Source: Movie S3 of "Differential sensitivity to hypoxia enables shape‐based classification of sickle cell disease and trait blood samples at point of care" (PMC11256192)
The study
The authors mix human blood with a low (0.1%) or high (0.3%) concentration of sodium metabisulphite, a chemical oxygen scavenger, to remove oxygen slowly or fast. They image the shapes of red blood cells from healthy people, people with sickle cell disease and carriers (sickle cell trait).

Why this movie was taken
It is one of a set of real-time recordings of disease and trait samples at the two concentrations. This one is a trait sample (T187, heterozygous, with both normal and sickle haemoglobin) in 0.1% metabisulphite. The cells are unstained and seen in brightfield, with no fluorescent marker; the study's standard preparation is blood diluted 20-fold in a sealed glass chamber 30 µm high, at room temperature. Single panel, recorded at 30 fps; 30 min sped up 29.5 times. A printed clock reads 30 min at the end. No scale bar is visible in the frames supplied.

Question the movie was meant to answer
Do the red cells change shape during 30 min at this scavenger concentration, and if so when, how many and into what forms?

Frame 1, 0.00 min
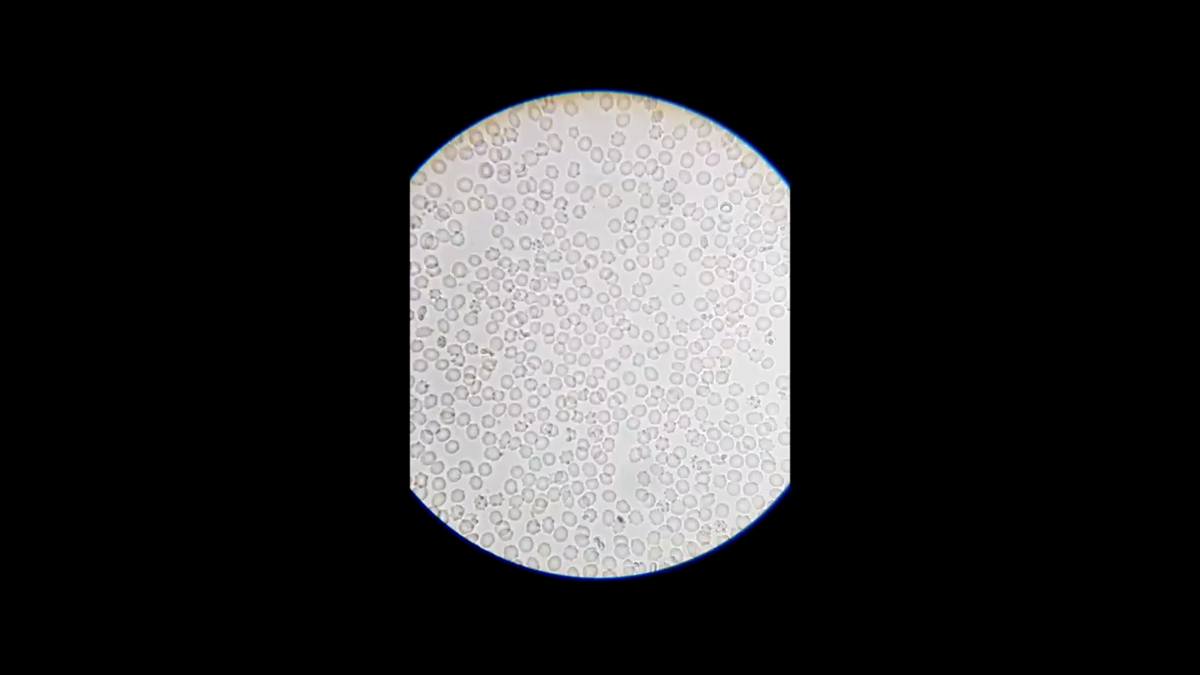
These are red cells from a sickle cell trait carrier, each a membrane bag of concentrated haemoglobin braced by a spectrin skeleton and without nucleus or organelles. Because the carrier has one normal and one sickle gene, each cell holds both haemoglobins, with the sickle form typically the minority at about 40%. Oxygenated, both stay dissolved and the cell remains a flexible disc. When sickle haemoglobin loses oxygen, its mutant β-chain valine can dock into a neighbouring molecule, and fibres nucleate and grow until they push the membrane out of shape. Normal haemoglobin dilutes this reaction and lengthens its delay, so trait cells rarely sickle at ordinary oxygen levels in the body. Here metabisulphite consumes the oxygen in a sealed chamber, testing whether a slow fall at 0.1% still takes them past that threshold.

At the start most cells are round or slightly oval discs, some overlapping, and I see no convincing population of sickles. A substantial minority already have scalloped or spiky outlines. These look like echinocytes, probably produced by storage, contact with glass or the medium rather than by fibres, so later spikes alone will not prove polymerisation. The small granular clumps may be platelets or strongly crenated cells.

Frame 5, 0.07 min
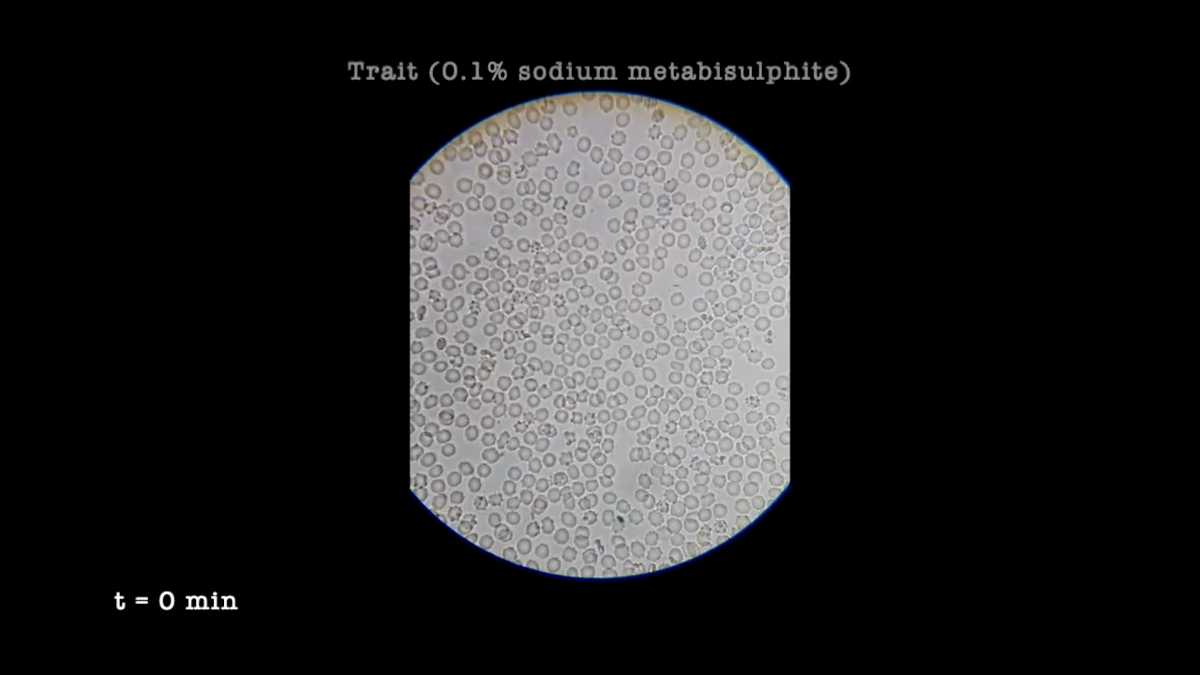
The red cells have not changed shape in these few seconds: smooth discs stay smooth, and the same scalloped or spiky cells keep their projections. The whole field darkens evenly, cells and empty medium alike, which points to camera exposure and not to haemoglobin losing oxygen.

That stability fits cells whose haemoglobin is probably still largely oxygenated and dissolved. Metabisulphite has to use up the oxygen in the medium and draw more out of the cells, and even then fibres must nucleate before they can push on the membrane. In trait cells that delay is expected to be long, because normal haemoglobin dilutes the sickle form. A few seconds cannot rule out early oxygen loss, since brightfield shape reports only fibres large enough to bend the cell.

The cells barely move from their places, so individual discs can be matched across the interval. Four seconds is too short to tell whether they have settled or are drifting slowly.

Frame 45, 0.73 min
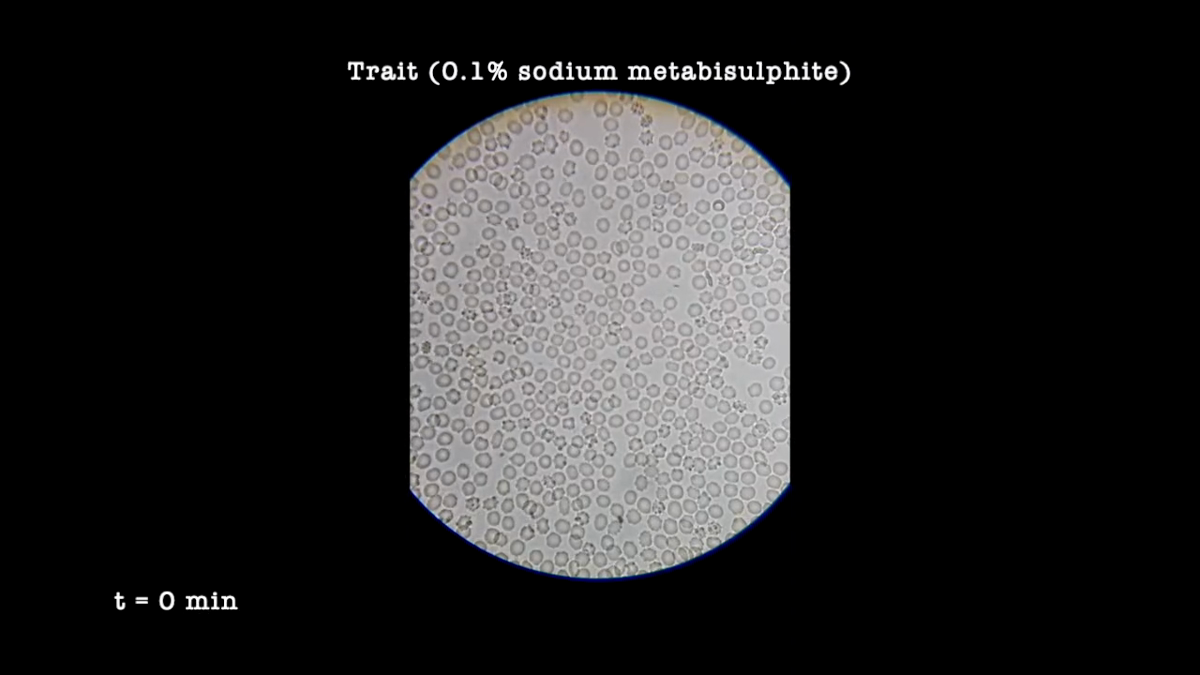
The red cells keep their shapes through the first minute, but they do not stay put. Smooth discs remain discs, echinocytes keep their projections, and I see no new crescents or long points, so fibres have not visibly deformed any cell. This fits haemoglobin that is still mostly oxygenated or still within the delay before nucleation, which shape alone cannot separate.

Neighbouring cells drift together by roughly half a cell width, while specks on the glass stay fixed. Residual flow in the freshly sealed chamber probably carries them, and they cannot be stuck firmly to the glass. Some overlapping cells seem to have slid apart, as expected if they are still sinking into a single layer. Scalloped margins look somewhat crisper in places, but settling into focus or tilting could do that, so I would not count it as new crenation or early sickling.

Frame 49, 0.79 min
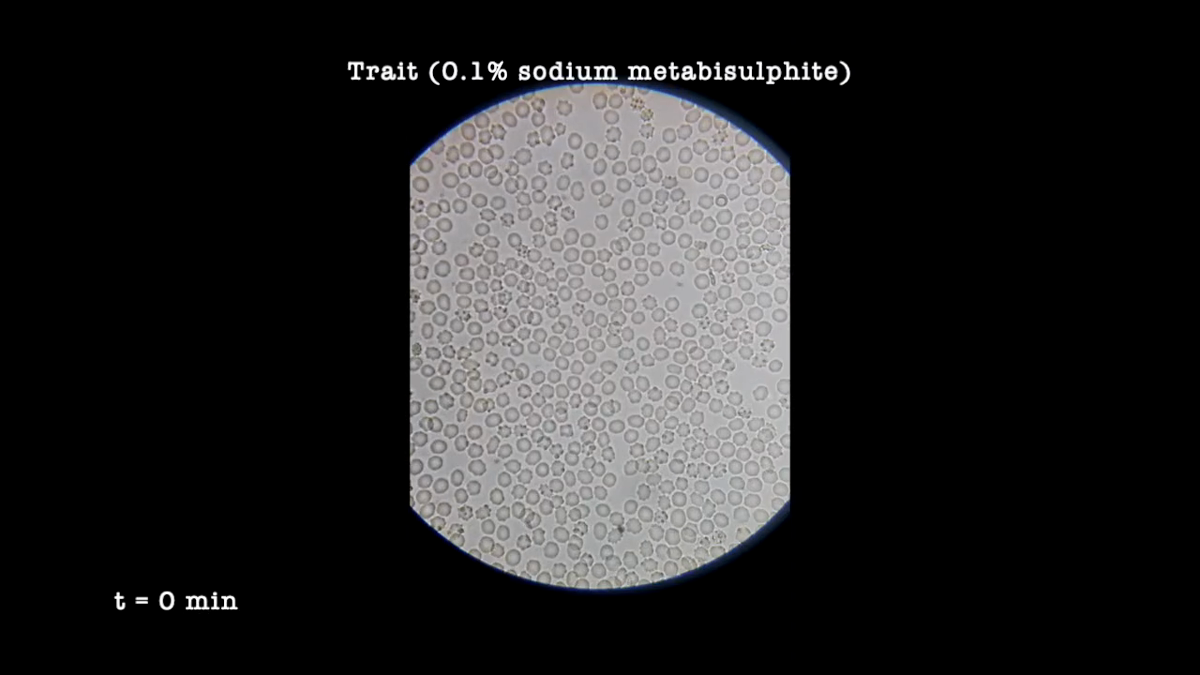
The red cells did nothing visible in these few seconds. Discs, scalloped cells and even an odd square-sided one keep their outlines, with no new crescents or points, so no cell holds enough fibre to bend its membrane. Cells and specks spread outward together because the view was enlarged slightly, so this is neither swelling nor flow; any remaining drift is too slow to detect here.

The sharper view helps with the granular clumps I had left open between platelets and crenated cells. Many are about as wide as a red cell and carry evenly scattered dark dots, so they are more likely echinocytes whose spicules are seen face-on. In other work, such short, regular spicules form when the outer half of the membrane expands relative to the inner half, as can happen with ATP loss or alkalinity near glass. Fibre bundles more often stretch a cell along one or a few axes, a useful distinction later.

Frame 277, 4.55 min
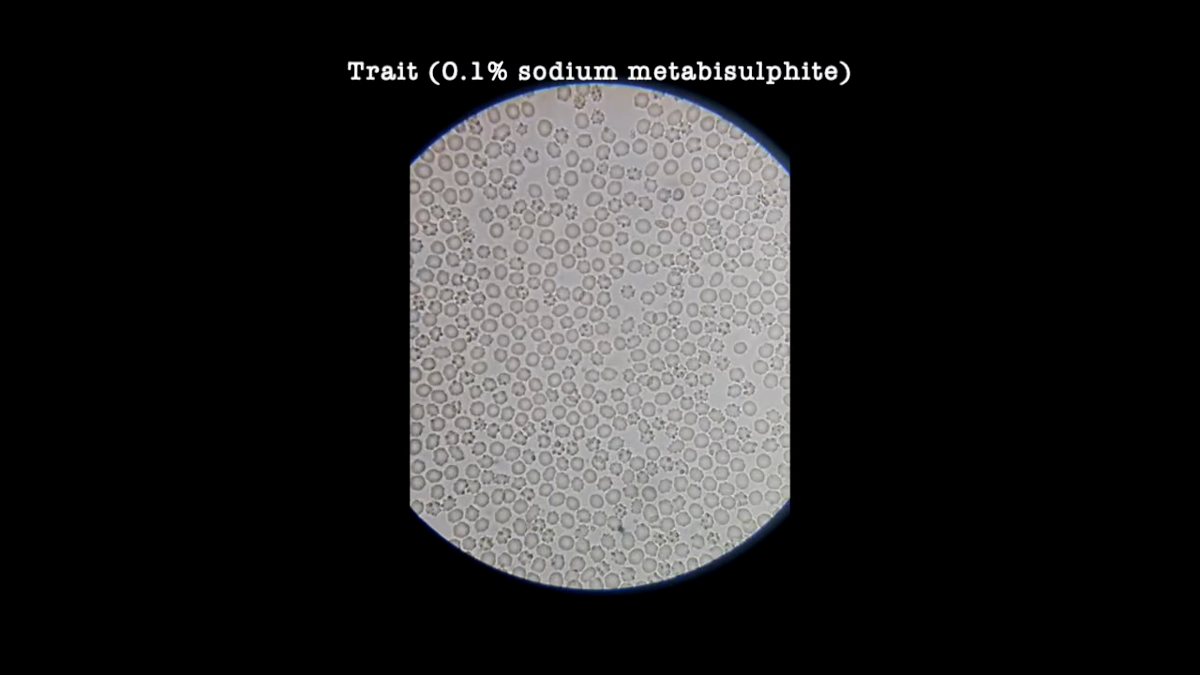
The red cells still show no convincing sickling by about 4.5 minutes. Most remain smooth discs, and the scalloped cells keep short, regular projections all round the rim instead of being drawn out along one axis. Their haemoglobin has therefore not assembled enough fibre to bend the membrane, although some oxygen may already have left it.

The echinocytes' spicules look bolder, with more dark dots on their faces. Some may be crenating further, probably through the membrane or medium effects suggested earlier, but settling into focus could look similar.

Flow carries the cells sideways by up to about three cell widths past a fixed speck, slowing through the interval as residual currents in the chamber presumably die down. One narrow, dark cell could be mistaken for a new sickle. It is already narrow, with small bumps, in the first minute, and it swings its long axis round as it drifts while keeping its length and width and never showing a round face. It is therefore more likely a cell that was elongated from the start than fresh polymerisation or a disc tilted for a moment.

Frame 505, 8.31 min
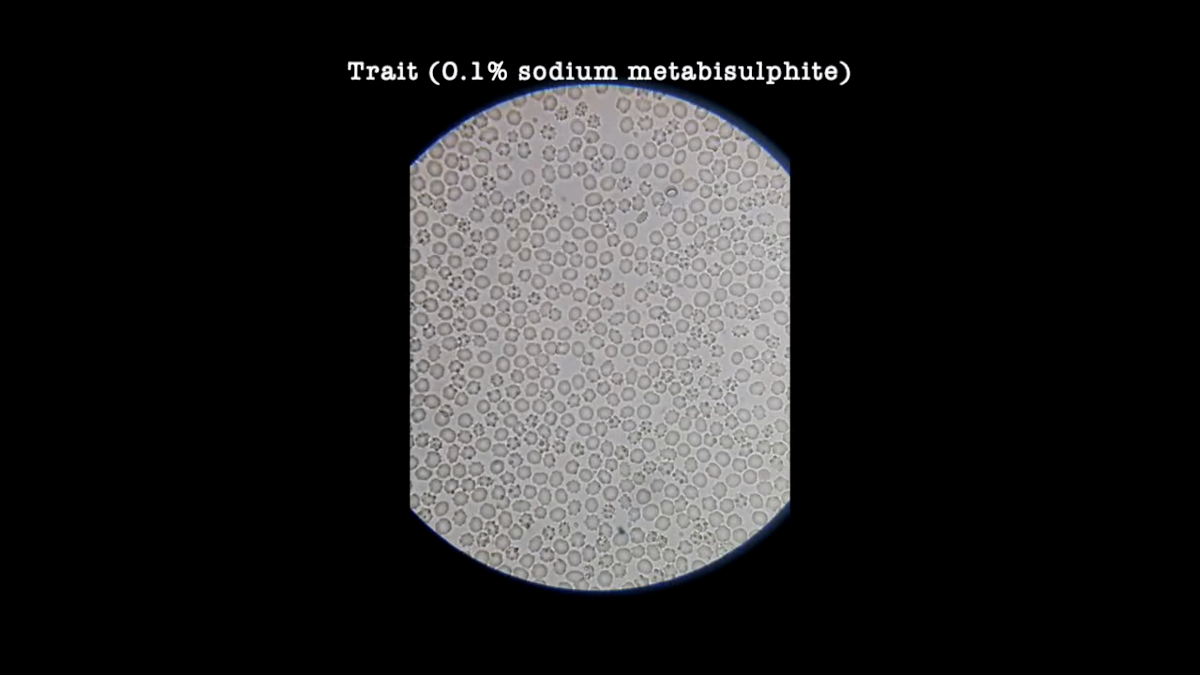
The red cells have still not visibly sickled by a little over 8 minutes, so any fibres remain too few or too small to distort the membrane. A slower change is under way instead: some discs are becoming crenated, and spiculated cells rise from roughly 30% to between a third and two-fifths of the field. Their short spicules ring the whole rim, as expected of a membrane change. In a trait cell, normal haemoglobin and slow scavenging probably both prolong the delay to sickling, but shape cannot show how much oxygen has been lost.

The narrow cell I questioned earlier keeps its length, its small bumps and its narrow outline while it turns through many angles. That fits a rigid or already elongated, lightly crenated cell, and it sprouts no points. Another slim, bumpy profile appears nearby for a short time and is then lost, as a tumbling echinocyte would be.

Residual flow is weaker, moving many cells about one cell width or less. A small, bright-centred object lags behind its neighbours and turns in place, showing round and oval, bowl-like views, so it is probably a cupped red cell held loosely on the glass.

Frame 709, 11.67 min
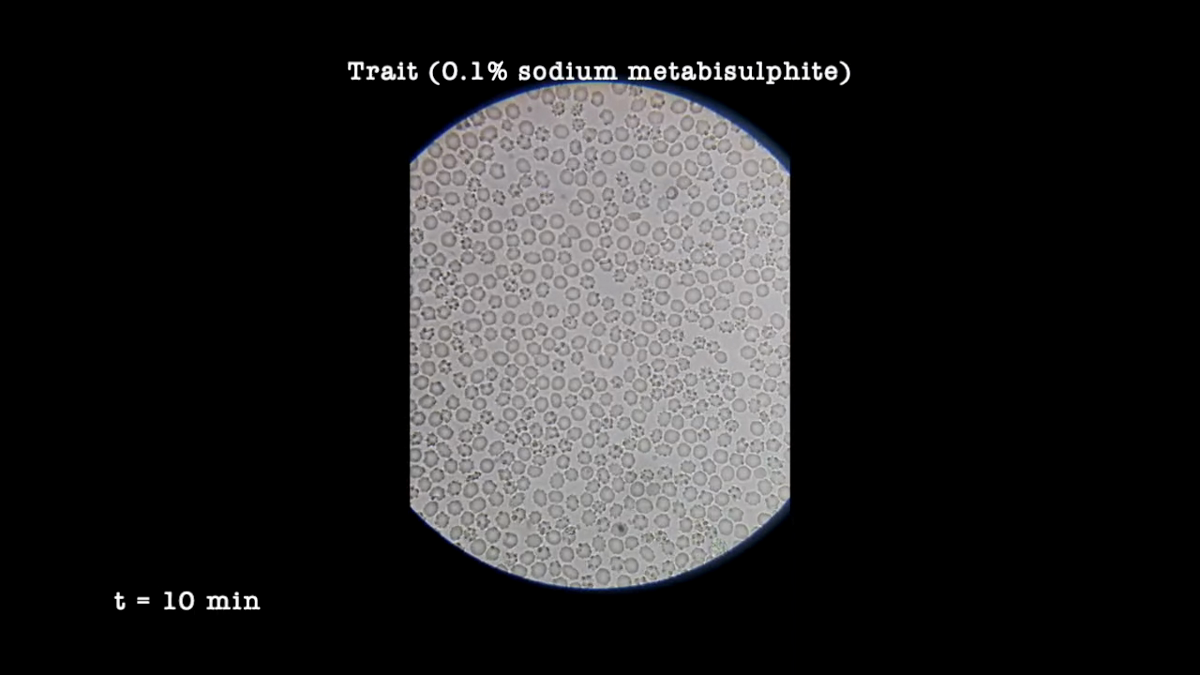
The red cells pass the movie's printed 10-minute mark without visible sickling. Smooth discs remain the most common form, although spiculated cells continue to increase, to around two in five, and no group of cells stretches into crescents or long points. The trait cells therefore still hold too little fibre to deform their membranes. Either their haemoglobin has not lost enough oxygen, or its normal fraction is still delaying nucleation; outline alone cannot decide.

One disc in the middle of the field shows a notched, drawn-out side. It was a plain oval cell a few minutes before and now touches a round neighbour, so contact, folding or tilting is more likely than sickling, though slight fibre growth cannot be excluded from one view.

Weak flow still shifts and rearranges the cells. The bright-centred object stays put as they pass and continues to turn between round and oval views, supporting a cupped cell attached loosely to the glass over a bubble.

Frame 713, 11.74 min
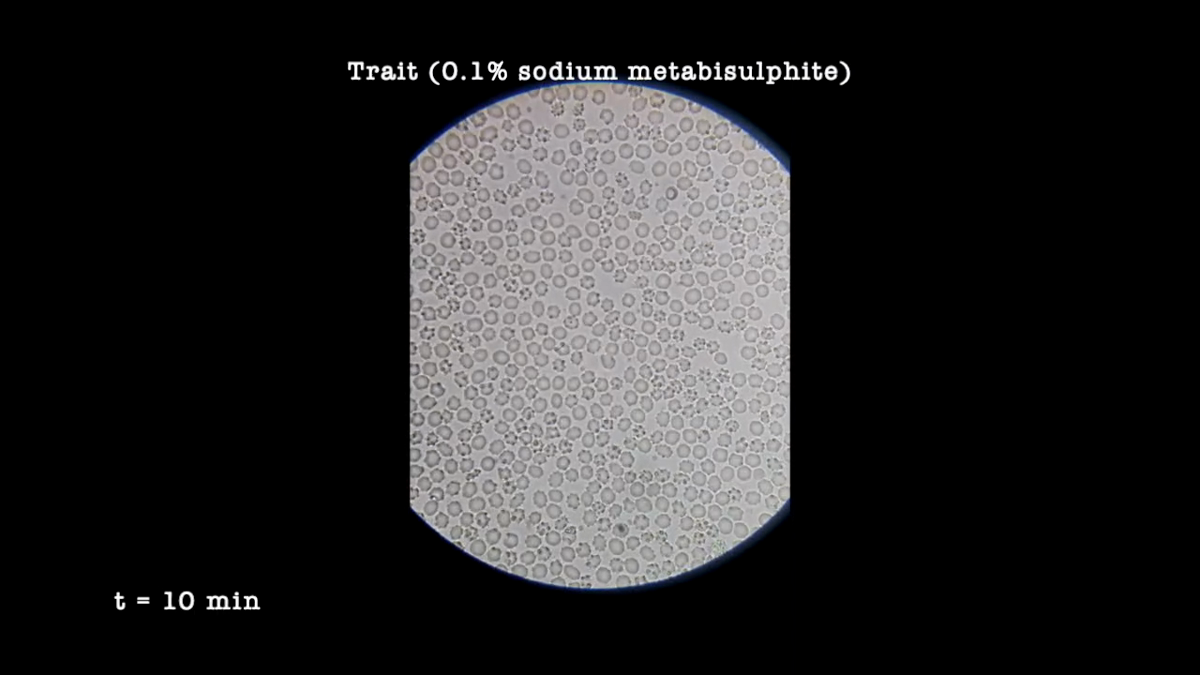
The red cells hold their shapes over these four seconds. Smooth discs stay smooth, echinocytes keep short spicules around the rim, and no cell stretches into a crescent or grows a long point. Fibre growth large enough to bend a membrane is therefore still not evident, though a pause this brief says nothing about how much oxygen the haemoglobin has lost.

The notched disc is still notched, on the side facing the round cell it nearly touches, and the indentation has not lengthened into a point. That makes contact, folding or a pre-existing defect more likely than growing fibres, although four seconds is too short to exclude slow growth. Some spicules look darker, but a slight focus change would do that, so I do not count it as further crenation.

Most cells barely shift relative to their neighbours, so flow is too weak over this interval to explain a shape change by tumbling.

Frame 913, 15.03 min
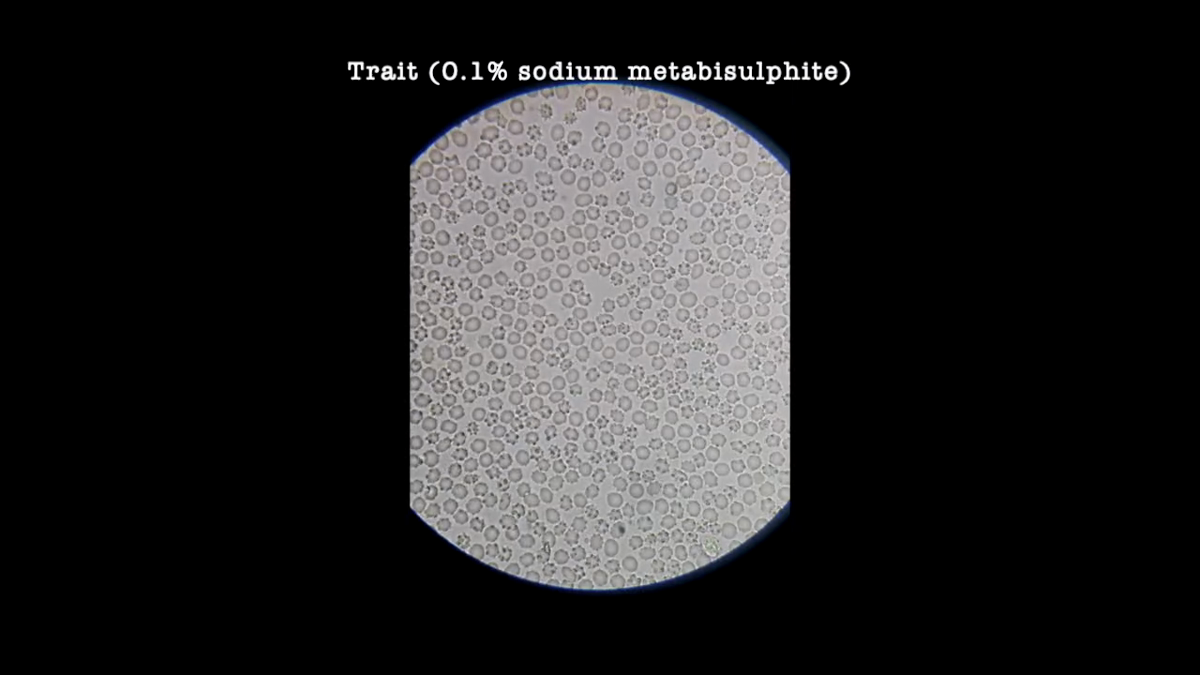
The red cells reach the halfway point of the recording still unsickled. Discs remain the common form only narrowly, as echinocytes with short spicules around the whole rim slowly gain on them. No group of cells draws out into crescents or long points, so any polymer remains too sparse or too short to overcome the membrane skeleton. The longer lag fits trait haemoglobin, but incomplete oxygen removal at 0.1% would look the same.

The notched disc loses its notch within about a minute as it separates from its round neighbour, and then continues as an oval, scalloped cell. Growing fibres should have held or extended the distortion, so contact, tilting or folding explains it better. A few slim profiles near the edges, one dark and uneven, are probably tilted or overlapping cells, since they stay isolated.

Weak flow still rearranges cells by up to about one cell width, not all in the same direction. The bright-centred object stays put while a neighbouring cell comes to overlap it, again suggesting that it is held to the glass.

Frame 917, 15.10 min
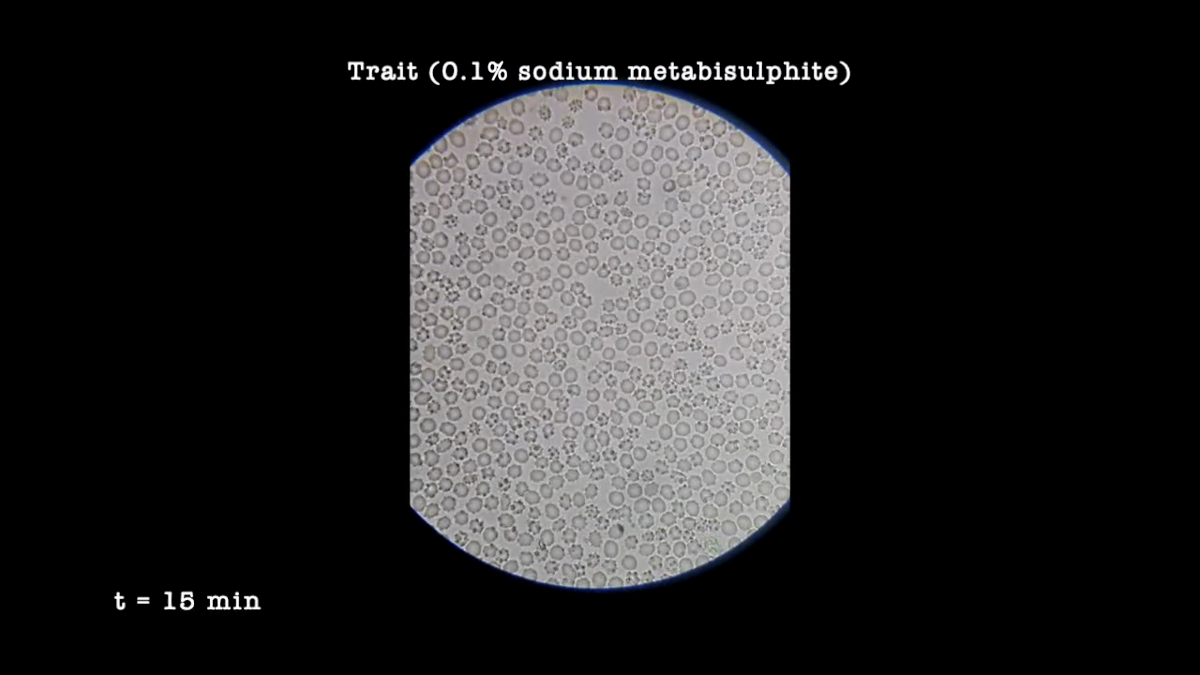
The red cells keep their shapes over these four seconds, as the printed clock shows 15 min. The same smooth discs can be matched one to one, the echinocytes keep short spicules all round, and no cell extends a long point or bends into a crescent. Any haemoglobin fibres still cannot visibly deform the membrane, but four seconds is too short to reveal slow polymer growth. Many spicules look darker; this happens across the field without outlines lengthening, so sharper focus or image quality is likelier than a burst of crenation.

In the lower part of the field, echinocytes and scalloped discs now appear nearly as common as smooth cells, so calling discs the common form is less secure here. A slim profile among them stays bumpy and short, which favours a tilted or folded echinocyte over a sickle.

Cells creep only a small fraction of their width, one sliding slightly past a dark speck that stays put, so weak flow persists.

